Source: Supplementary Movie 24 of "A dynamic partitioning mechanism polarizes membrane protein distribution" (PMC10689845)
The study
The authors ask what determines where lipid-anchored and integral proteins sit in the plasma membrane of migrating cells, using Dictyostelium, macrophage-like and neutrophil-like cells. One approach is optogenetic: 488 nm light makes a cytosolic CRY2PHR fusion bind a CIBN-tagged membrane protein.

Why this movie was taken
It is the control for an experiment in which a positively charged peptide (R+) is recruited. Here CRY2PHR-mCherry carries no peptide. Cells are human HL-60 cells differentiated into neutrophils, on fibronectin and stimulated with fMLP before imaging. Left, green: Lyn11-CIBN-GFP, the lipid-anchored membrane partner. Middle, magenta: CRY2PHR-mCherry. Right: transmitted light. The channel assignment is inferred from the text and colours. The 488 nm light is applied over the whole field, intermittently; the paper sets its start at 0 s. The printed clock runs from 0 to 1400, taken as seconds, about 7 s per frame. Scale bar 10 µm.

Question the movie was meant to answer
Where are the two fluorescent proteins in the cell over time under blue light, and does their distribution change as the cell moves?

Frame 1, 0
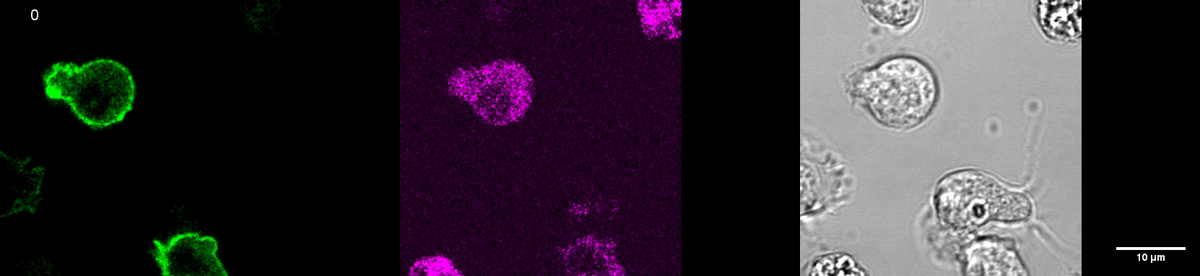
These neutrophil-like cells crawl by holding two membrane states at once: a front where fMLP signalling through Ras, PI3K and Rac drives actin-based protrusion, and a back organized by RhoA and myosin. In other work, the inner membrane leaflet is less negatively charged at protrusions than at the back, so a recruited cationic peptide could be drawn rearward. This control removes the peptide. Lyn11, a short lipid-modified sequence, anchors CIBN to the inner leaflet; blue light should make CRY2PHR bind it, showing where the bare recruitment pair settles.

The well-labelled upper cell already looks polarized, with a rounded body and one small, ruffled lobe that is probably its front, though only movement will confirm this. Lyn11-CIBN traces its whole outline and is brightest in the lobe, where folded membrane could raise the signal without any true enrichment. CRY2PHR-mCherry fills the cell interior, lobe included, with no distinct rim, so little has been recruited yet. A second cell, cut off below, also has a ruffled, Lyn11-lined edge. Expression varies: two cells at the edges of the field carry strong CRY2PHR but no evident Lyn11-CIBN, so they should lack a membrane partner and keep it cytosolic.

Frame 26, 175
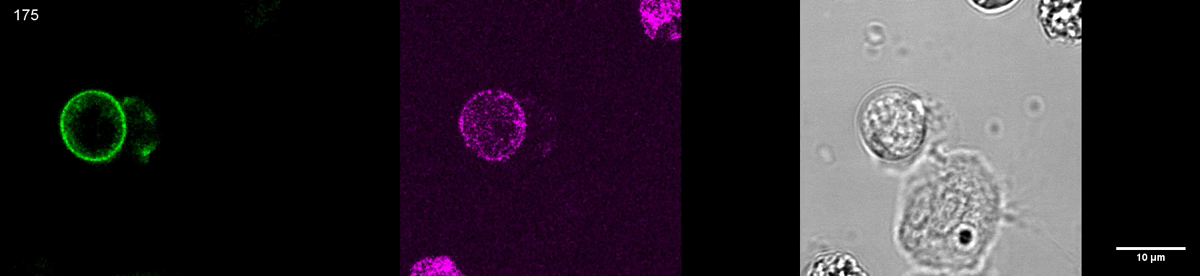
Blue light recruits CRY2PHR within the first half minute, while the upper cell loses its polarity. From 0 to 28 s the CRY2PHR inside the cell falls by about 40% and its outermost membrane layer brightens about threefold, so a rim level with or slightly above the interior replaces the dark edge. Binding to Lyn11-CIBN is the simplest reading: the upper edge cell without evident Lyn11 keeps its CRY2PHR undiminished over the same 28 s, so bleaching does not explain the loss. Elsewhere the CRY2–CIBN pair has reached membranes within 5 s [PMC9062429]. After 28 s the rim-to-interior ratio gains little, so some CRY2PHR stays unbound, or out-of-plane membrane adds to the interior signal.

Over the same 28 s the cell pulls in its lobe and rounds up, so my earlier "front" was transient. It later extends a ruffled protrusion on the side facing the unlabelled neighbour (119 s), withdraws it, and by 175 s has a broad, faint one beside that cell. It shifts only about half a cell diameter, so probably Rac-driven protrusions form but lack the adhesion or persistence to pull the body along.

Around the body, Lyn11 stays nearly even. Both proteins enter the 119 s protrusion. In the latest one both look dim, but Lyn11's unbroken rim at its base suggests the protrusion lies partly outside the focal plane, so this isn't evidence of depletion.

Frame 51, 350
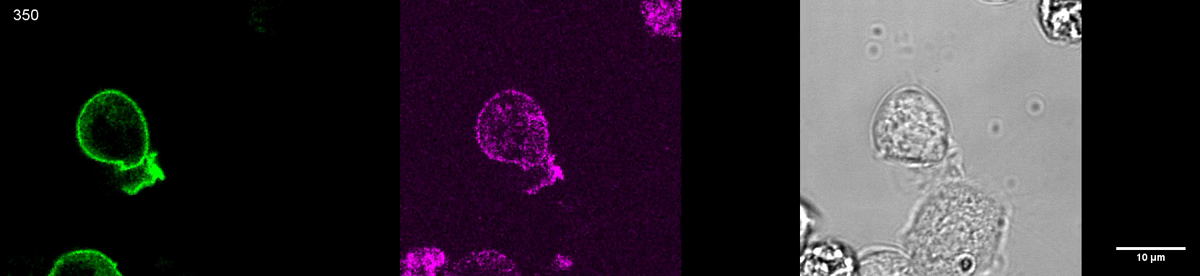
The upper cell keeps building and dismantling fronts without committing to one. At 203 s it has ruffled lobes on two sides. By 231 s the one facing away from the neighbour dominates and stretches the body, yet by 266 s it has shrunk to a blunt corner. A narrow protrusion follows at 294 s, and by 350 s a folded one points toward the neighbour. Each lasts roughly a minute or less, and the body barely travels. Probably local Rac–actin activity ignites and is quenched before one site can suppress its rivals, though weak adhesion could also contribute.

Recruitment adds little in this interval: CRY2PHR's rim stays about as strong relative to the interior as it has been since the first half minute, so the pair seems to be near a steady state. CRY2PHR enters each new protrusion with Lyn11-CIBN. At 350 s both are brightest in the same folds, where stacked membrane could explain the excess, so the bare pair shows no sign of avoiding the front. These bright lobes strengthen the out-of-focus reading at 175 s. A second cell carrying both proteins has moved into view below.

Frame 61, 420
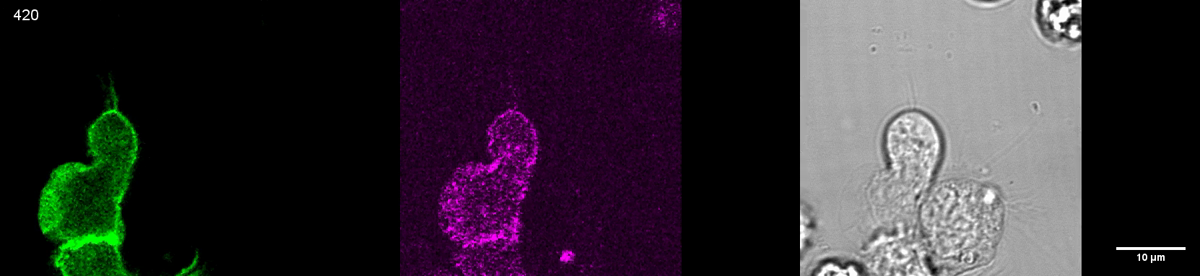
The upper cell commits to a front and moves its contents into it. Its folded protrusion splits into competing tips by 371 s, then from 385 s the body pours in behind them. The Lyn11-poor interior, probably including the nucleus, shifts forward, and the tip nearest the neighbour is lost. The front turns away from that cell: from 392 s transmitted light shows a thin lamella spreading on the far side, with Lyn11-CIBN at first faint there, and by 413 s it meets the ruffled second cell. The lobe then looks suddenly broad at 420 s, chiefly because the focal plane has moved nearer the substrate, so this step is not a burst of growth. Behind it, a narrowed, rounded rear trails thin retraction fibres. This suggests Rac-driven spreading ahead, RhoA–myosin squeezing behind and real substrate adhesion, weakening my earlier poor-adhesion idea.

Lyn11-CIBN and CRY2PHR occupy both front and rear, so the bare pair shows no strong rearward sorting even with clear polarity. The brighter interior at 420 s is probably ventral membrane, since the edge cells dim too. The intense Lyn11 line at the contact probably combines two apposed membranes.

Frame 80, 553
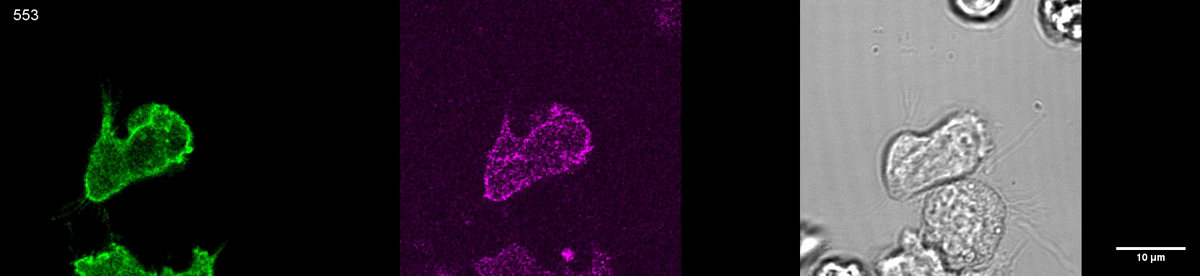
The upper cell reverses its polarity, so the commitment I described at 420 s was temporary. Its lobe keeps ruffling against the second cell until about 462 s, then withdraws. From 504 s ruffles appear on the opposite flank, beside the old tail, and by 511 s the abandoned side trails retraction fibres. By 532 s the ruffles form a new front, and by 553 s the body is flowing into it. The old tail remains as a tethered spur, so the new front arises next to it. Contact may have inhibited the first front, letting Rac activity win elsewhere and RhoA–myosin take over the abandoned side, but spontaneous turnover could do the same.

Lyn11-CIBN and CRY2PHR line both the new front and the front-turned-rear. At 532–546 s CRY2PHR measured against Lyn11-CIBN is about a third lower along the front edge than along the rear edge, so a mild rearward lean is possible just after the flip, though the total CRY2PHR signal per area is about equal at the two ends. The rimless, even label at 490–511 s is probably ventral membrane in focus. The former contact edge now has an ordinary rim, supporting two apposed membranes earlier.

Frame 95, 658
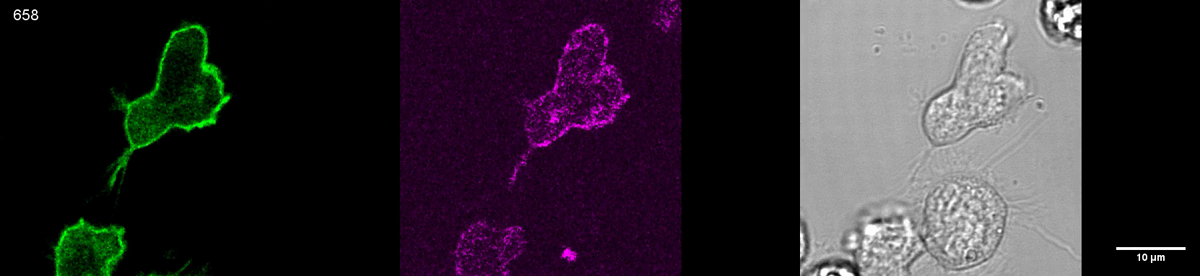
The reversed front becomes the cell's most productive yet, carrying it about 10 µm away from its neighbours. From 574 to 623 s it spreads a broad, thin lamella that excludes the granular cytoplasm, as a dense actin network would. The body flows in behind, while the old tail's spur shrinks to a stub and the rear draws into a tethered, fibrous tail. Probably Rac-driven actin growth leads and RhoA–myosin contraction hauls the rear free of its adhesions.

After 623 s the front stalls and splits. By 644 s a bulge has formed on its flank, and by 658 s the original lobe has lost its lamella and become smooth, while the flank ruffles. Actin assembly is probably shifting there, repeating the earlier competition between fronts.

Lyn11-CIBN and CRY2PHR both label the lamella, the tail fibres and later the flank ruffle. Per area, the front third holds about 0.9 times as much CRY2PHR as the rear third, so the bare pair is not strongly sorted rearward during sustained migration. Relative to Lyn11-CIBN, CRY2PHR is again about a third lower along the lamella's edge, where the thin lamella holds less unbound protein, so a mild lean to the rear cannot be excluded. The ruffle's extra brightness again fits folded membrane.

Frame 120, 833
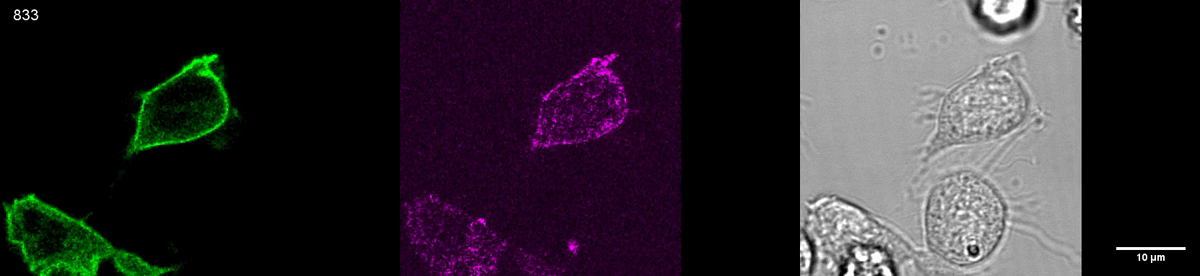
The flank ruffle wins, as suspected at 658, but its front then collapses. By 686 s the upper cell has absorbed the smooth old lobe, and by 714 s it stretches into an arc behind a ruffled tip. From 742 to 777 s it shortens and rounds while its tethered tail widens, as if cytoplasm were being squeezed backward once protrusion failed; a ruffle that opens at one corner of the blunted front at 749–763 s is also lost. Ruffling resumes near that corner by 798 s, and by 833 s the tail has pulled in, leaving a faint strand, probably as contractility overcame adhesion.

The second cell meanwhile climbs beside its round neighbour and reaches the first cell's tail by about 714 s, with ruffles there at 742 s. At 756 s, still touching the tail, it puts out a narrow projection elsewhere, which joins its body by 763 s and broadens; the cell spreads that way and is off the tail by about 805 s. Contact inhibition is possible, but the new projection comes some 40 s after contact, so spontaneous repolarization fits as well.

Lyn11-CIBN lines fronts and rears in both cells. CRY2PHR follows it in the upper cell without rearward sorting; in the second its dim, grainy signal is less informative.

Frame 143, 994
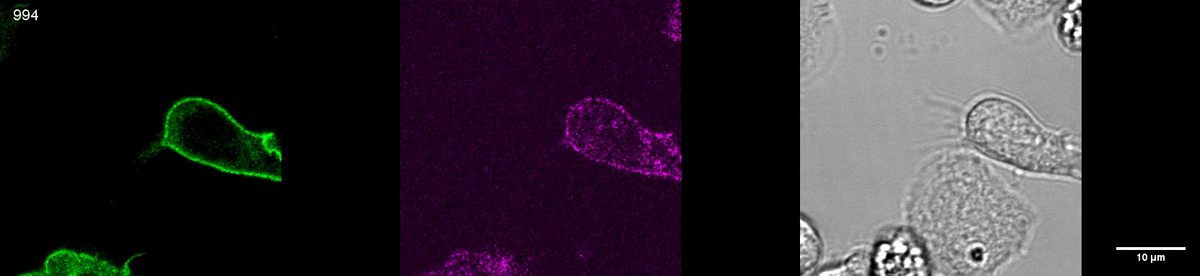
The upper cell repolarizes again and this time pulls away. The ruffle present at 833 s is gone by 861 s, replaced by a folded front on another flank. By 889 s that region has split into a smooth lobe and a ruffled one facing the round, unlabelled neighbour, which it reaches around 896 s. The smooth lobe shrinks by 917 s, ruffling extends along the side between the two, and by 966 s a broad, scalloped front leads away from the neighbour. The cell elongates until its tip leaves the field at 994 s, behind it a smooth, rounded rear still tethered by fibres. Probably the rival Rac–actin sites merged into one front, while RhoA–myosin kept the rear rounded.

The neighbour starts to lose its compact outline at about 903 s, just after it is touched, and then flattens broadly. Contact could have triggered this, but so could its own delayed activation.

Lyn11-CIBN still lines front and rear. CRY2PHR follows into the ruffles without rearward sorting, though its rim is grainy and the final front is cut off.

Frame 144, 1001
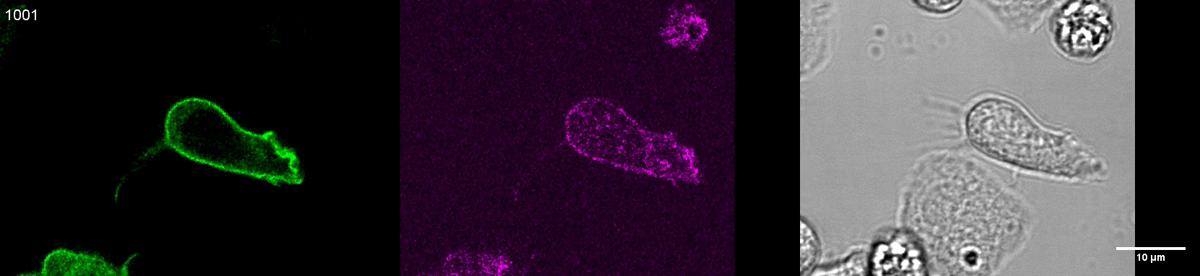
The upper cell hardly moves in these 7 s. The field has been widened, which brings its cut-off front into view, so the newly visible tip can't be read as new growth. The cell is a tapered wedge, with a rounded rear and a blunt, folded tip about 3 µm past the old border. The organelle-rich cytoplasm thins out toward that tip, as expected where actin fills a protrusion, and the rear stays put on its fibres, so probably Rac-driven protrusion leads while adhesion still holds the back.

The tip settles the gap I left at 994: Lyn11-CIBN and CRY2PHR are both concentrated in its folds and both still label the rear, so the bare pair is not sorted rearward; stacked membrane could explain the brightness. Lyn11-CIBN, and faintly CRY2PHR, also trace a long retraction fibre, more visible now probably through focus. The round cell now in full view, with CRY2PHR but almost no Lyn11, has label through its interior and no clean rim, supporting partner-dependent recruitment.

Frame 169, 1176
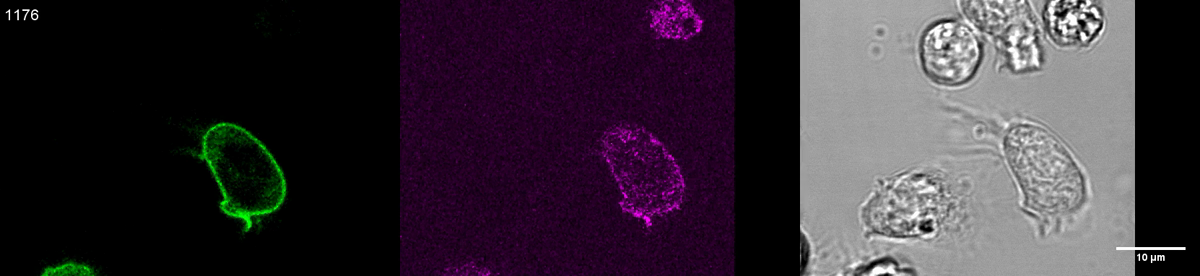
The upper cell turns its front, pulls its rear forward, then loses momentum. By 1057 s the narrow tip has widened into a scalloped edge with two competing corners. By 1092 s the edge facing back toward the flattened neighbour has won, and the Lyn11-poor interior, probably including the nucleus, has moved in behind it. From 1120 s that front smooths and the cell shortens to an oval; the rear gains about 6 µm although the tip makes no net advance. Probably Rac–actin assembly waned while RhoA–myosin kept contracting. The long retraction fibre recoils to a knob by 1057 s, though others still tether the rear. At 1176 s a small ruffle marks renewed protrusion at the front's corner.

Meanwhile the flattened neighbour draws its cytoplasm to one side and becomes compact again, so its spreading was temporary.

Lyn11-CIBN and grainy CRY2PHR stay on both ends and enter the new ruffle, again without rearward sorting. Lyn11's hazy rear interior at 1092–1120 s is probably ventral or internal membrane.

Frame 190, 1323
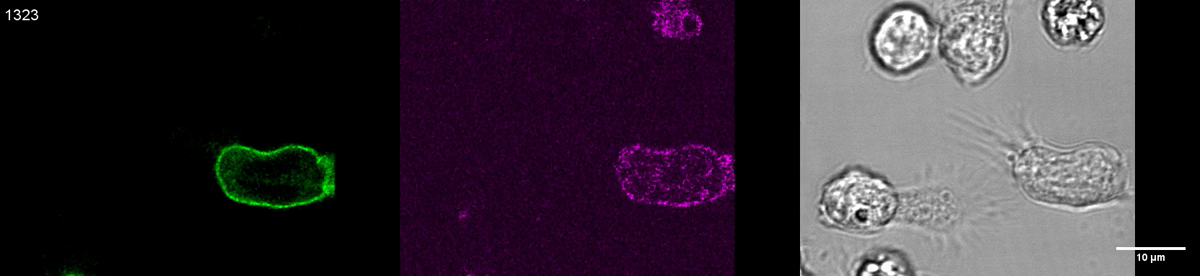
The upper cell turns again after a last effort at its old front. The small ruffle at 1176 s becomes a pointed tip there by 1183 s, and by 1204 s further points have formed along the flank facing away from the flattened neighbour. These smooth out by 1225 s, and the cell shortens by 1246 s. A single thin projection then rises on that flank (1246–1260 s); from 1267 s a broad, folded front opens beside it and leads the cell to the field edge by 1323 s, at least 6 µm on, while the fibre-tethered rear hardly moves. Probably a fresh Rac–actin burst won there, stretching the body faster than RhoA–myosin could free the rear.

The neighbour's body rounds up and shifts away, leaving a thin, granular, fibre-fringed strip on the opposite side, probably a trailing tail.

Lyn11-CIBN and grainy CRY2PHR line both ends of the upper cell and are bright in its folded front, so there is still no rearward sorting. Lyn11's hazy front at 1274 s is probably folded membrane viewed face-on. The upper edge cell without evident Lyn11 still holds CRY2PHR inside, without a rim.

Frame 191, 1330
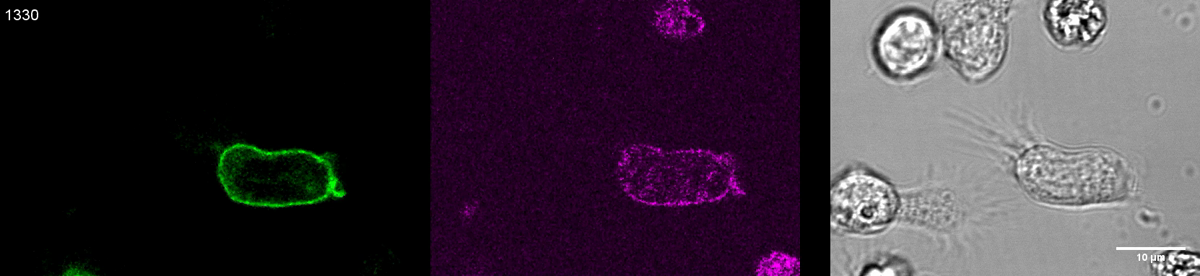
The upper cell keeps its polarity but gains little ground in these 7 s. The widened view now takes in its previously cut-off front, so the exposed tip can't be counted as growth. Lyn11-CIBN shows a rim there with fainter folds ahead of it and one small, bright projection reaching only 1–2 µm past the old border. The granular body stops behind this thin veil, the shoulder behind the front flattens slightly, and the rear stays on its fibres. Probably actin-based ruffles are being rearranged at the front while adhesion still holds the back.

CRY2PHR follows Lyn11-CIBN into these folds and the projection, and still marks the rear, so the full cell again shows no clear rearward sorting.

A strongly CRY2PHR-labelled cell newly exposed at the lower edge has little evident Lyn11 and no distinct rim, as expected without enough membrane partner.

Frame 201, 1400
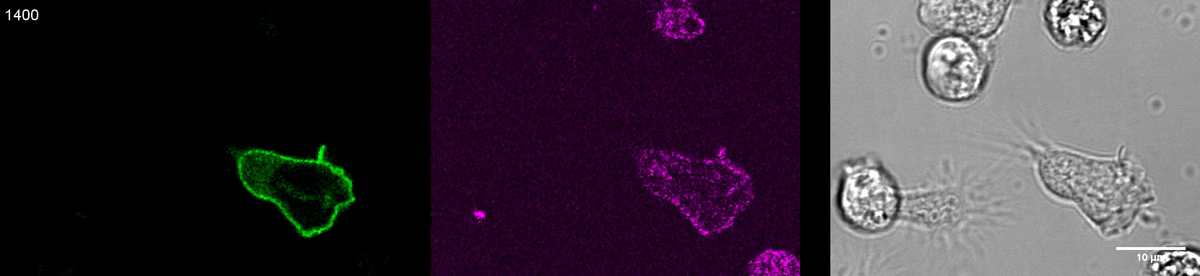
The upper cell's front splits, then rejoins as a fan, and this time the rear follows. A ruffle on the flank just behind the tip (1344–1351 s) grows into a second lobe, notched off from the tip at 1365 s. By 1379 s the notch has nearly filled and both lobes share one scalloped edge. Probably neighbouring Rac–actin sites merged rather than one quenching the other. The Lyn11-poor interior shifts into the fan, while the rear narrows and advances about 3 µm, its fibres gathering at one corner, consistent with RhoA–myosin contraction and partial release of adhesion. By 1400 s the upper corner's ruffle has given way to a thin projection, perhaps a fold seen edge-on.

Lyn11-CIBN lines the fan, projection and rear, and grainy CRY2PHR follows. Lyn11's haze inside the rear is probably ventral or internal membrane, since the rim there is no brighter. The bare pair thus ends without visible rearward sorting, so a rearward shift with R+ would point to the peptide.

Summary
Neutrophil-like cells probably move by pairing Rac–actin protrusion at a front with RhoA–myosin contraction at a rear; this movie shows the shape changes, not those activities. At 0 s, Lyn11-CIBN outlines the main cell while CRY2PHR fills its interior. By 28 s the interior has lost about 40% of its CRY2PHR and a rim has formed, consistent with light-induced binding to Lyn11-CIBN; the rim then gains little for the rest of the movie. Edge cells with little or no evident Lyn11 keep CRY2PHR inside.

The main cell repeatedly replaces its front. Short-lived protrusions up to 350 s give way to a front that meets a second cell by 413–420 s. That front withdraws, and a new one beside the old tail carries the cell away (532–623 s). The cell rounds by 777 s, repolarizes and leaves a neighbour around 966–994 s, shortens into an oval after 1120 s, then extends again from 1267 s. At 1365–1400 s two lobes merge into one fan and the tethered rear partly follows. In other work, local Rac inhibition at the front helps HL-60 cells change direction [PMC10553818], which could explain this turnover. The two proteins accompany it without strong or lasting segregation.

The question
Lyn11-CIBN stays on the membrane at front, rear and retraction fibres. CRY2PHR moves from the interior toward that membrane within about half a minute, then follows Lyn11-CIBN through changes of polarity. In polarized phases the front third of the cell holds about 0.9–1.5 times as much CRY2PHR per area as the rear third. In the paper's movie of R+ recruitment in an HL-60 cell (Supplementary Movie 23), the same ratio is about 0.5, so rearward sorting of that size would have been seen here. Measured against Lyn11 along the rim, CRY2PHR leans mildly rearward at 392–630 s (about 0.7) and forward after 665 s (about 1.1–1.5), so there is no consistent preference. The movie thus argues against strong rearward sorting by the bare pair. It answers partly, because CRY2PHR is dim, focus varies, unbound protein adds to the signal, the front is sometimes cropped, and each movie's measurement rests on one cell. Excluding subtle bias needs measurements normalized to a membrane marker across many cells.

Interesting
First, front changes often accompany cell contact: withdrawal after 462 s, the second cell repolarizing at 756 s some 40 s after reaching the tail, and departure after contact near 896 s. This could be contact inhibition of locomotion. Confidence is low, because the delays vary and fronts also turn over without contact. Compare isolated and colliding cells carrying Rac and RhoA reporters.

Second, the rear stays fibre-tethered while fronts change, and the 532 s front arises beside the old tail. Adhesion may limit travel and bias where polarity reforms. I am fairly confident of the tethering, but not of the bias. Vary fibronectin density, or block integrins or ROCK, and measure rear release and front position.

Third, recruitment is fast but looks incomplete: CRY2PHR's rim levels off at roughly the brightness of its interior, while Lyn11's is about twice its own. CRY2PHR may outnumber CIBN, or intermittent light may leave part of it unbound; membrane above and below the focal plane could also add interior signal. Confidence in the plateau is good, in its cause low. Vary the expression ratio or light dose, and follow release in the dark. CRY2PHR's grain needs no clustering: it scales with the square root of signal, as noise does, and its pattern mostly does not persist between frames, although CRY2 can oligomerize in blue light [PMC5601944].

